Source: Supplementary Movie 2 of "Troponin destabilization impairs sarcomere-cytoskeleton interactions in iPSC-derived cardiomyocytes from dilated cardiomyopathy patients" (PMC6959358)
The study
The authors turn human induced pluripotent stem cells (iPSCs) into heart muscle cells (cardiomyocytes) in monolayer culture. They compare cells from healthy people, cells from patients with inherited dilated cardiomyopathy carrying the troponin T mutation R173W, and a CRISPR/Cas9 line in which troponin T is knocked out. Troponin T is part of the protein complex that controls contraction in the sarcomere.

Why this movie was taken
It is one of three movies that go with the basic description of the three kinds of culture after differentiation. The file carries no label. From the order in which the text names the lines, this is probably the patient R173W culture, but this is not certain; it could be the healthy control or the knock-out. It appears to be a single transmitted-light view of living cells, in grey, with no fluorescent marker mentioned. Of 312 frames, about 155 are distinct. Frame interval, culture age and scale are not given.

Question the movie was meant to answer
Do the cells in this culture show any movement of their own, and if so, where and in what pattern over time?

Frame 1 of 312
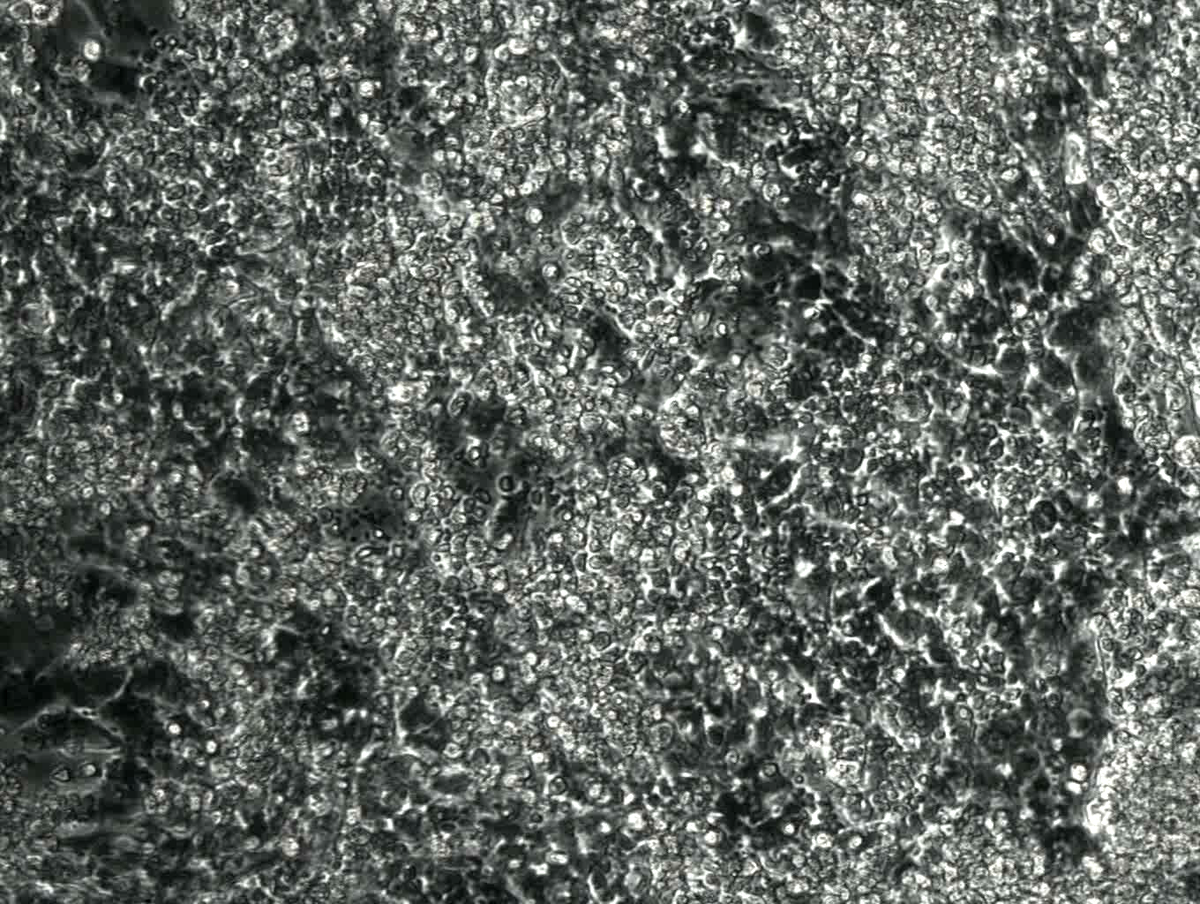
This is a crowded sheet of iPSC-derived cardiomyocytes, probably mixed with non-muscle cells, as is usual after monolayer differentiation. Small, refractile, granular cells are packed almost to confluence, and many bright round bodies, probably loosely attached or dying cells, sit on top. Darker, thinner areas break up the sheet; in the largest gap, flat cells are spread out and joined by slender, taut-looking strands, suggesting that the culture is anchored and under some tension.

In a working cardiomyocyte, an action potential opens L-type calcium channels, and that calcium triggers further release from the sarcoplasmic reticulum. Calcium binds troponin C; troponin T, which ties the troponin complex to tropomyosin, helps pass this on so that tropomyosin shifts and myosin can pull on actin. Gap junctions spread excitation, so a coupled sheet twitches together, whereas isolated islands may beat separately. In other work, R173W weakens thin-filament regulation and force but need not abolish beating, while losing troponin T should uncouple calcium from contraction.

The movie tests whether these cells contract spontaneously, and how widely and regularly. One frame shows an intact, dense culture, but no sarcomeres can be resolved, and neither the beating phase nor the genotype can be read from it.

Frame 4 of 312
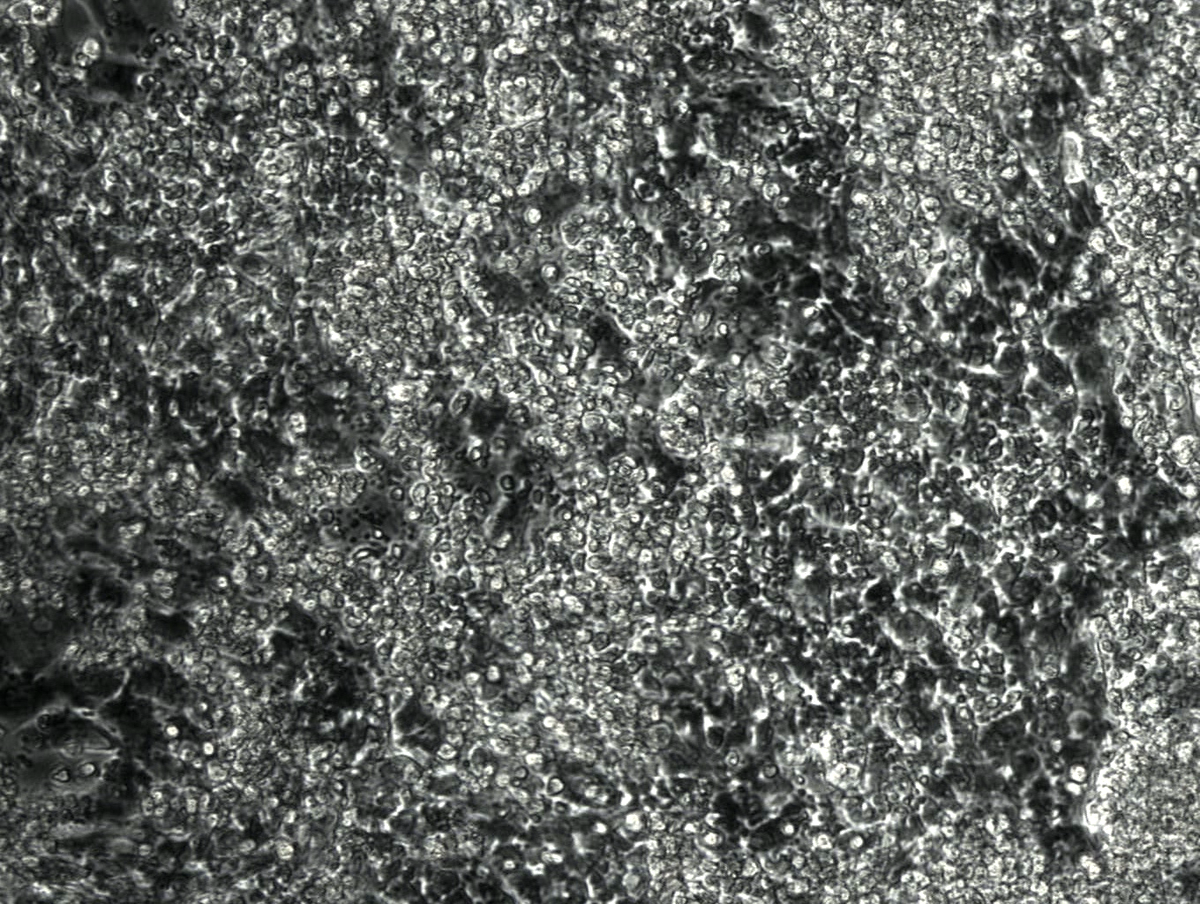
The sheet is already moving, and widely. Over the first three frames the cells hold their positions because the file repeats one picture; in the fourth, nearly the whole culture has shifted at once, each region in its own direction. The largest shift is in the cells just above the large lower-left gap, which slide toward the left margin by about a third of a cell width. The ring-shaped body near the centre and the round cells beside the gap move by about a tenth to a fifth of a cell width in other directions, and the dense lower-right border moves very little.

Neighbouring regions that move by different amounts and in different directions at the same instant cannot be stage drift. The likely cause is cardiomyocytes changing length and carrying their attached neighbours with them, while anchored cells resist. Video compression is settling as well, but it does not carry recognisable cells from place to place.

A single step cannot say whether the cells are shortening or recoiling, so the phase of a beat, its rate and the genotype are still open. A return of the same cells along the same paths would establish beating.

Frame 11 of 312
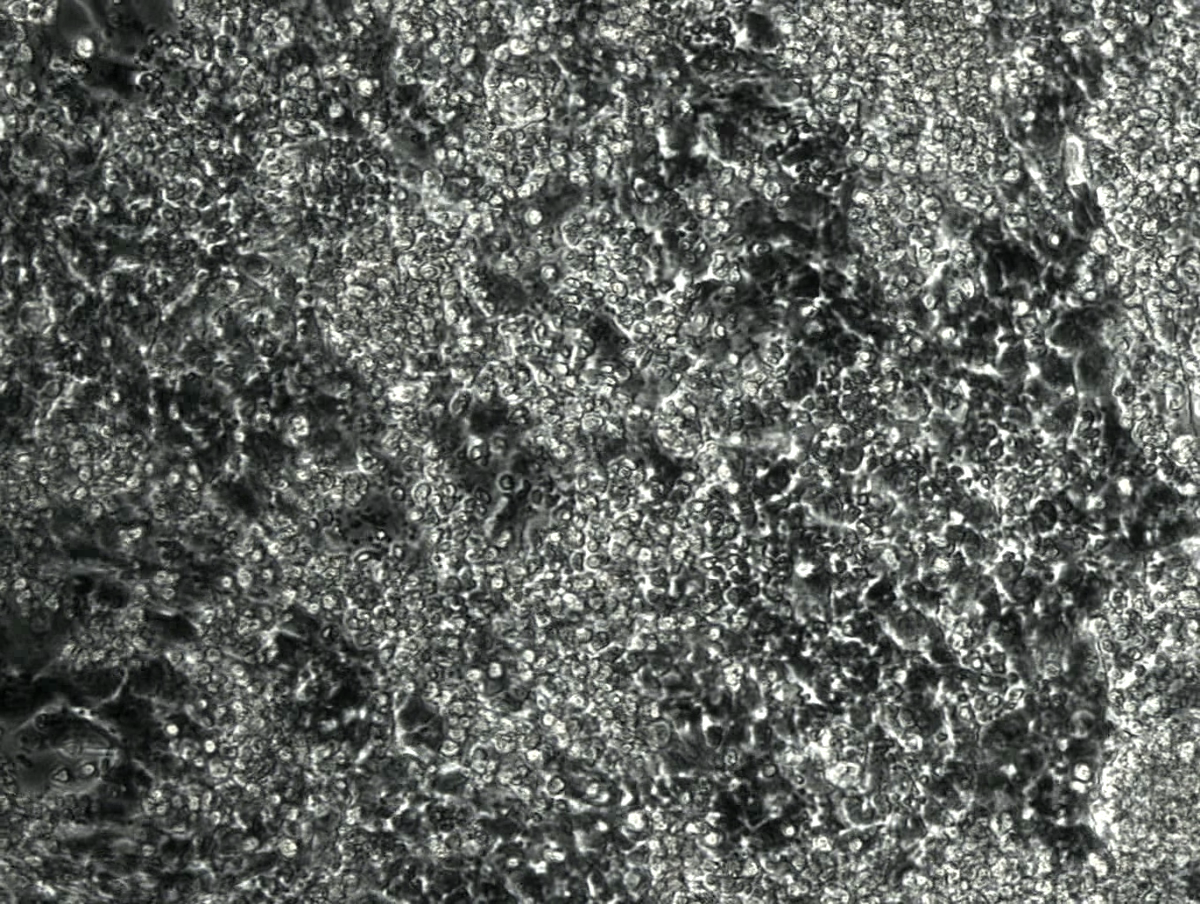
The sheet recoils and comes to rest, which is most simply read as relaxation after a contraction. The bright body in the upper-left gap moves outward by about a third of a cell width, and round bodies at the dense lower-right border move outward the opposite way by slightly less. Most of this happens in the first step, the remainder is slower, and by the end of the interval cells in all regions have stopped. The centre takes part too, but the ring-shaped bodies there move only a small fraction of a cell width.

Outward movement at both ends, fast at first and then slowing, is what an elastic sheet should do when its cardiomyocytes let go: calcium is pumped back into the sarcoplasmic reticulum, tropomyosin again blocks myosin, and the stretched matrix, junctions and passive cells pull everything back. Drift or a uniform focus change would not move regions in several directions by different amounts.

The whole field settling together suggests that the cells were activated together. A repeat of the cycle is still needed to call it a rhythm, and calcium itself is not seen.

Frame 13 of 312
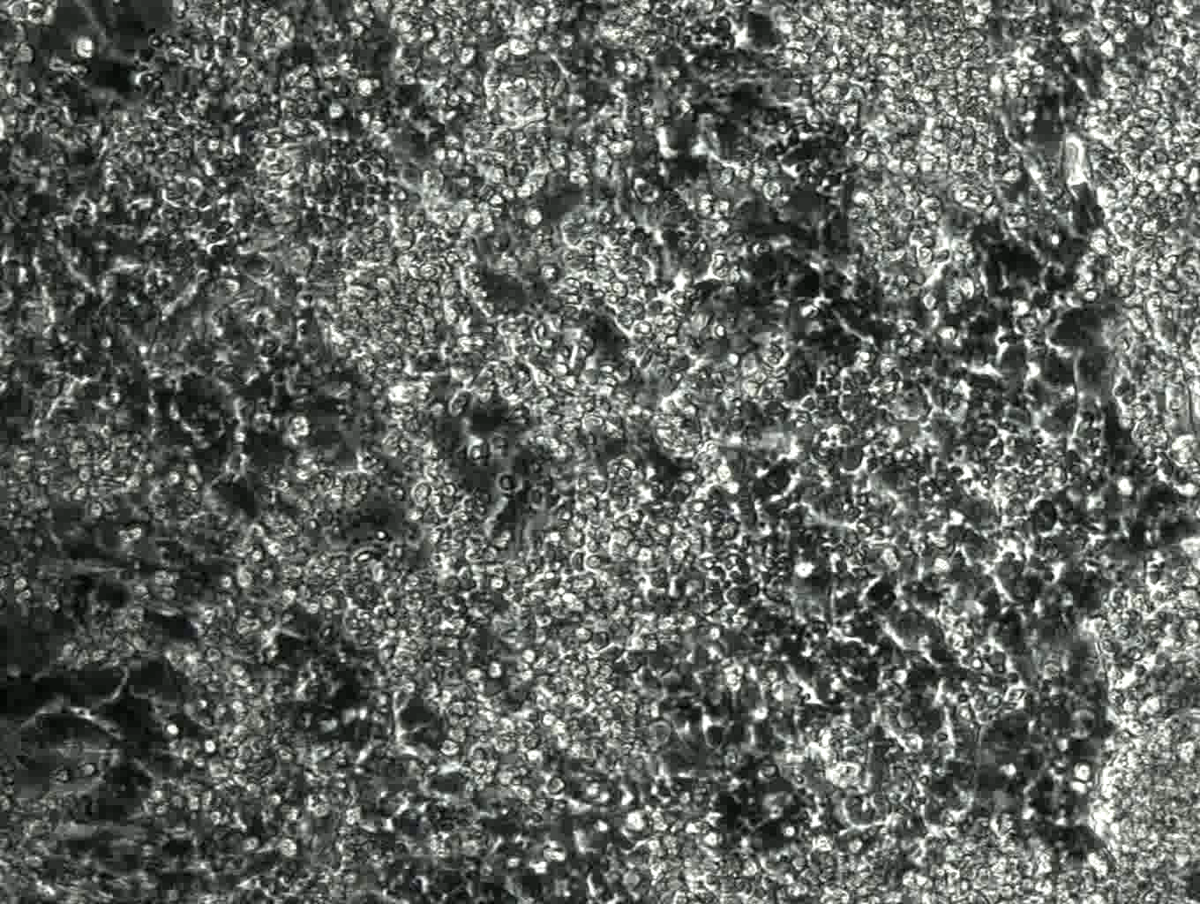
The sheet is at rest, in the pause after the recoil. Cardiomyocytes and neighbours in every region hold their positions, including the bodies in the upper-left gap and at the dense lower-right border, which have stayed where the recoil left them. The sudden loss of fine texture is a video compression refresh and moves no cells, so it does not weaken the earlier shifts.

In the resting phase of a beating cardiomyocyte, cytosolic calcium is low and tropomyosin blocks myosin binding, so the sheet takes the shape set by its elastic attachments. That the whole field is still at the same moment, having just moved together, fits a shared diastole better than unrelated local events. The interval holds very little new time, because many frames in the file are repeats, so the length of the pause cannot be judged from it.

Stillness here says nothing about genotype: healthy and R173W cells both pause between beats. The test is whether the next activation carries these cells back along the same paths.

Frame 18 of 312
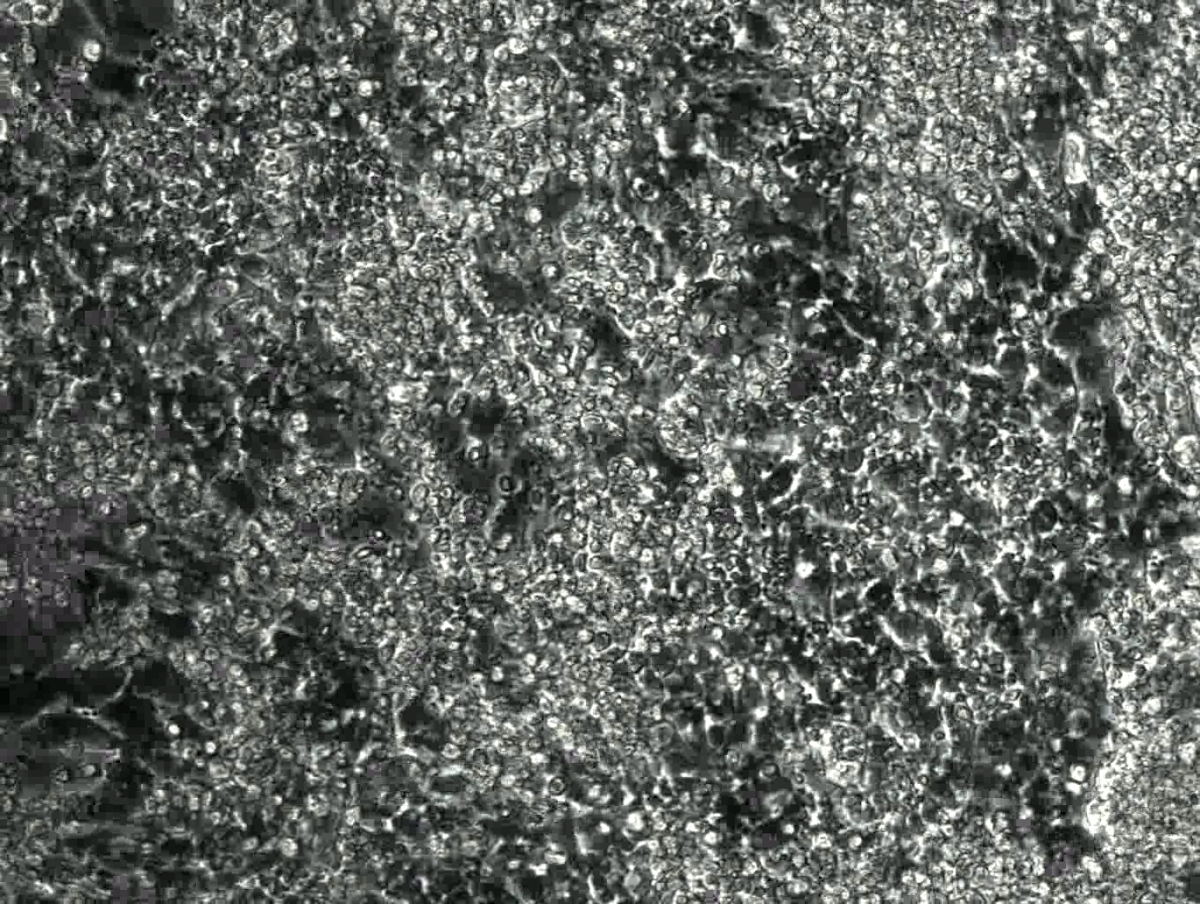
The sheet contracts. After two still frames, movement begins at frame 15, most clearly in the upper right and in the lower centre, while the left margin and the lower-right border have hardly moved. By frame 18 the whole field is displaced. The bright upper-left body has moved inward by about two fifths of a cell width, the cells above the large gap inward by more than half, and the lower-right border inward by about a quarter to a third. Upper-right cells move the other way, and the strands across the large gap are carried along by a fifth.

This is a coordinated contraction with uneven loads: cardiomyocytes that shorten pull their neighbours in, and softer or less active regions are stretched. Different directions in different regions rule out drift and a simple focus change.

The cells now sit almost exactly where they sat in the first frame, so contraction, recoil, rest and contraction complete one cycle of about 17 frames. The early movers may lie nearer the origin of excitation, or may just be easier to move. Calcium is not seen, so genotype stays undecided, although strong coordinated force makes a complete knock-out less likely.

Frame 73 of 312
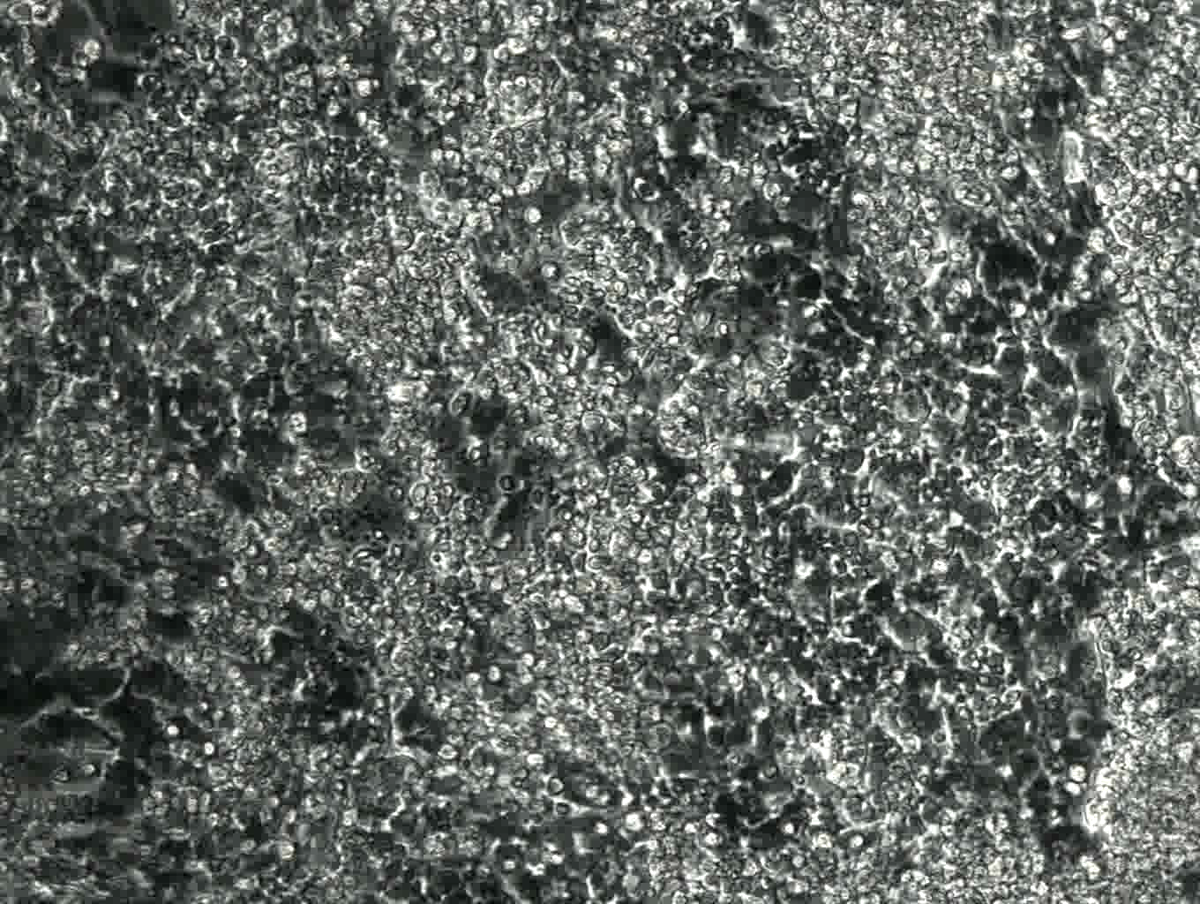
The sheet beats rhythmically. The contraction seen at frame 18 relaxes within about ten frames, and further contractions begin at about frames 33, 51 and 69; frame 73 falls in the last of them, so the culture is contracted here, not at rest. In every beat the bright upper-left body moves inward by about two fifths of a cell width and the lower-right border moves inward by about a third, and between beats both return to the same resting place.

Equal strokes with full return are what cyclic cross-bridge force produces when passive attachments provide the recoil. The two-sided pull therefore repeats, and the intervals of 15 to 18 frames differ by little more than the roughly 3.5-frame spacing between new pictures. One rhythm across the field suggests excitation shared through gap junctions, though mechanical coupling could help.

The compression patches come and go in step with the beats because the encoder struggles with moving tissue; they are a consequence of the motion.

Mouse hearts lacking troponin T do not contract (PMC2441440), so this beating argues against a complete knock-out. R173W cells do beat in other work (PMC9061684), so patient and control cannot be told apart.

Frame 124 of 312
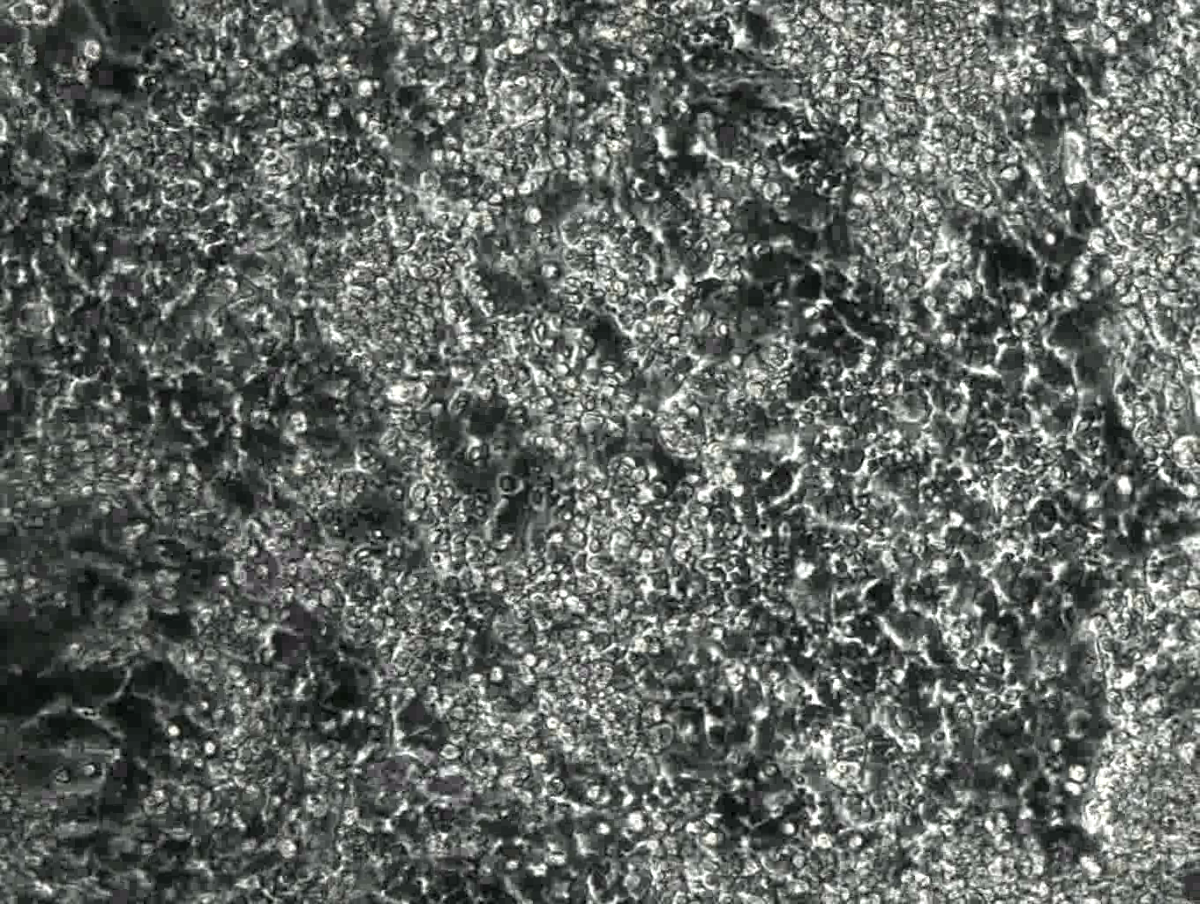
Three more coordinated contractions, beginning at about frames 87, 102 and 119, pass through the sheet, and the culture is near full contraction at frame 124. The upper-left body sits inward by about a third of a cell width, and the lower-right border is pulled inward by about as much from its own side.

The pictures that catch a beat just starting, at frames 102 and 119, repeat the order seen at the first full beat. Upper-right cells have already made most of their stroke, and round cells near the large gap have begun to move, while the upper-left body and the lower-right border have hardly started. A fixed order from beat to beat fits excitation that starts in one place, or a region with faster-activating cardiomyocytes; it would also fit heavily loaded margins that respond late. New pictures come too rarely to measure a conduction speed.

A loosely attached body rocking in the medium cannot explain this, since nearly every region moves with the same rhythm and returns. The culture shows no lasting deformation, so force and elastic recoil balance over each cycle. This supports functioning calcium-regulated contraction, still without separating control from R173W.

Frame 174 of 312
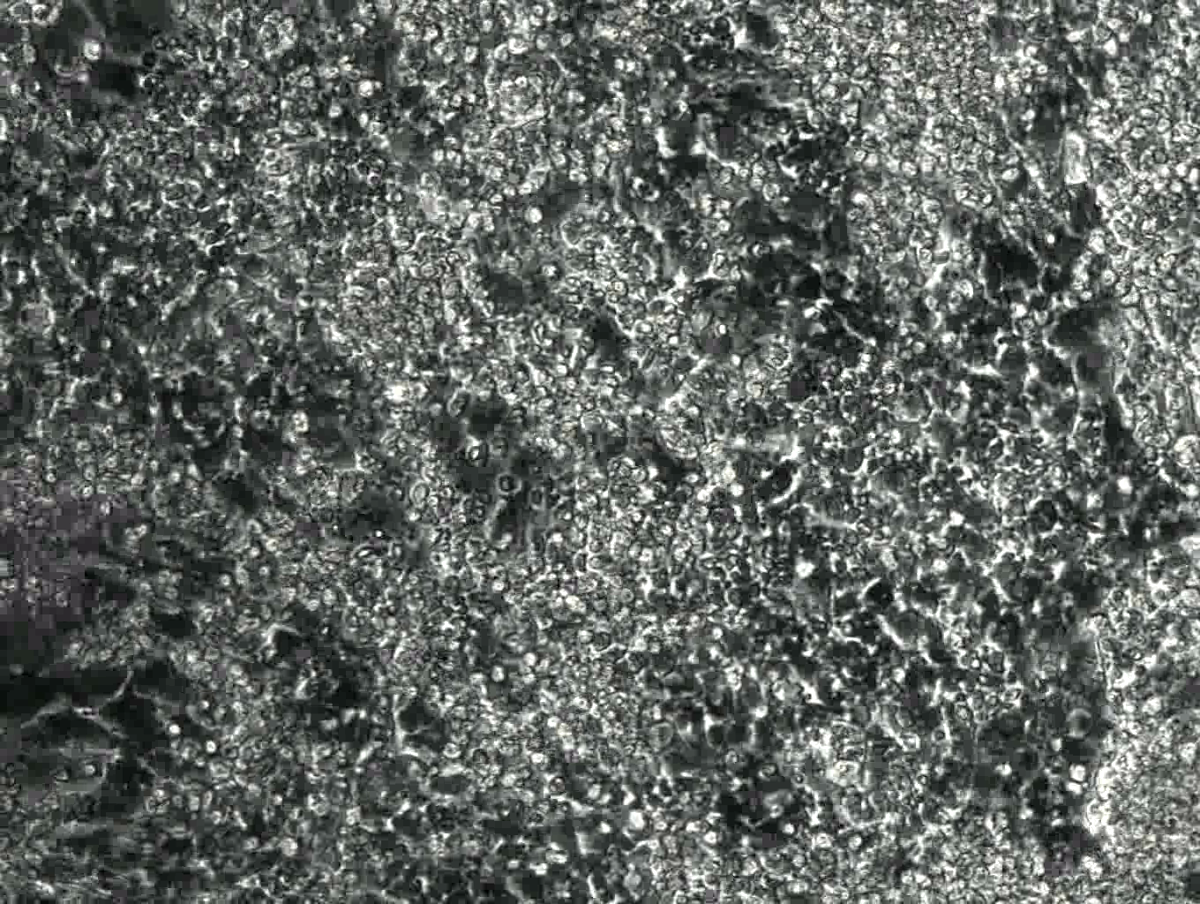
The sheet goes on beating, with contractions beginning at about frames 138 and 155 and a third just reached at frame 174, after several frames of rest. The cells above the large lower-left gap make the longest stroke, about half a cell width or more in each beat, toward the interior of the sheet.

The slender strands across that gap move with every beat, by about a fifth of a cell width, and then spring back to their resting place without detaching. They move less than the muscle-rich sheet above them, as expected if they belong to flat, probably non-muscle cells that are anchored to the dish and stretched by the contracting sheet. Such cells would act as springs in series: they limit shortening and store energy that helps recoil.

The mottled patch left of the gap is compression, but it appears when the cells move, so it marks beats and does not imitate them. Shared timing at the upper-left body, the lower-right border and the strands makes independent islands unlikely. Action potentials and calcium are not seen directly. Coordinated force over this many cycles makes an absence of troponin T improbable, while control and R173W remain open.

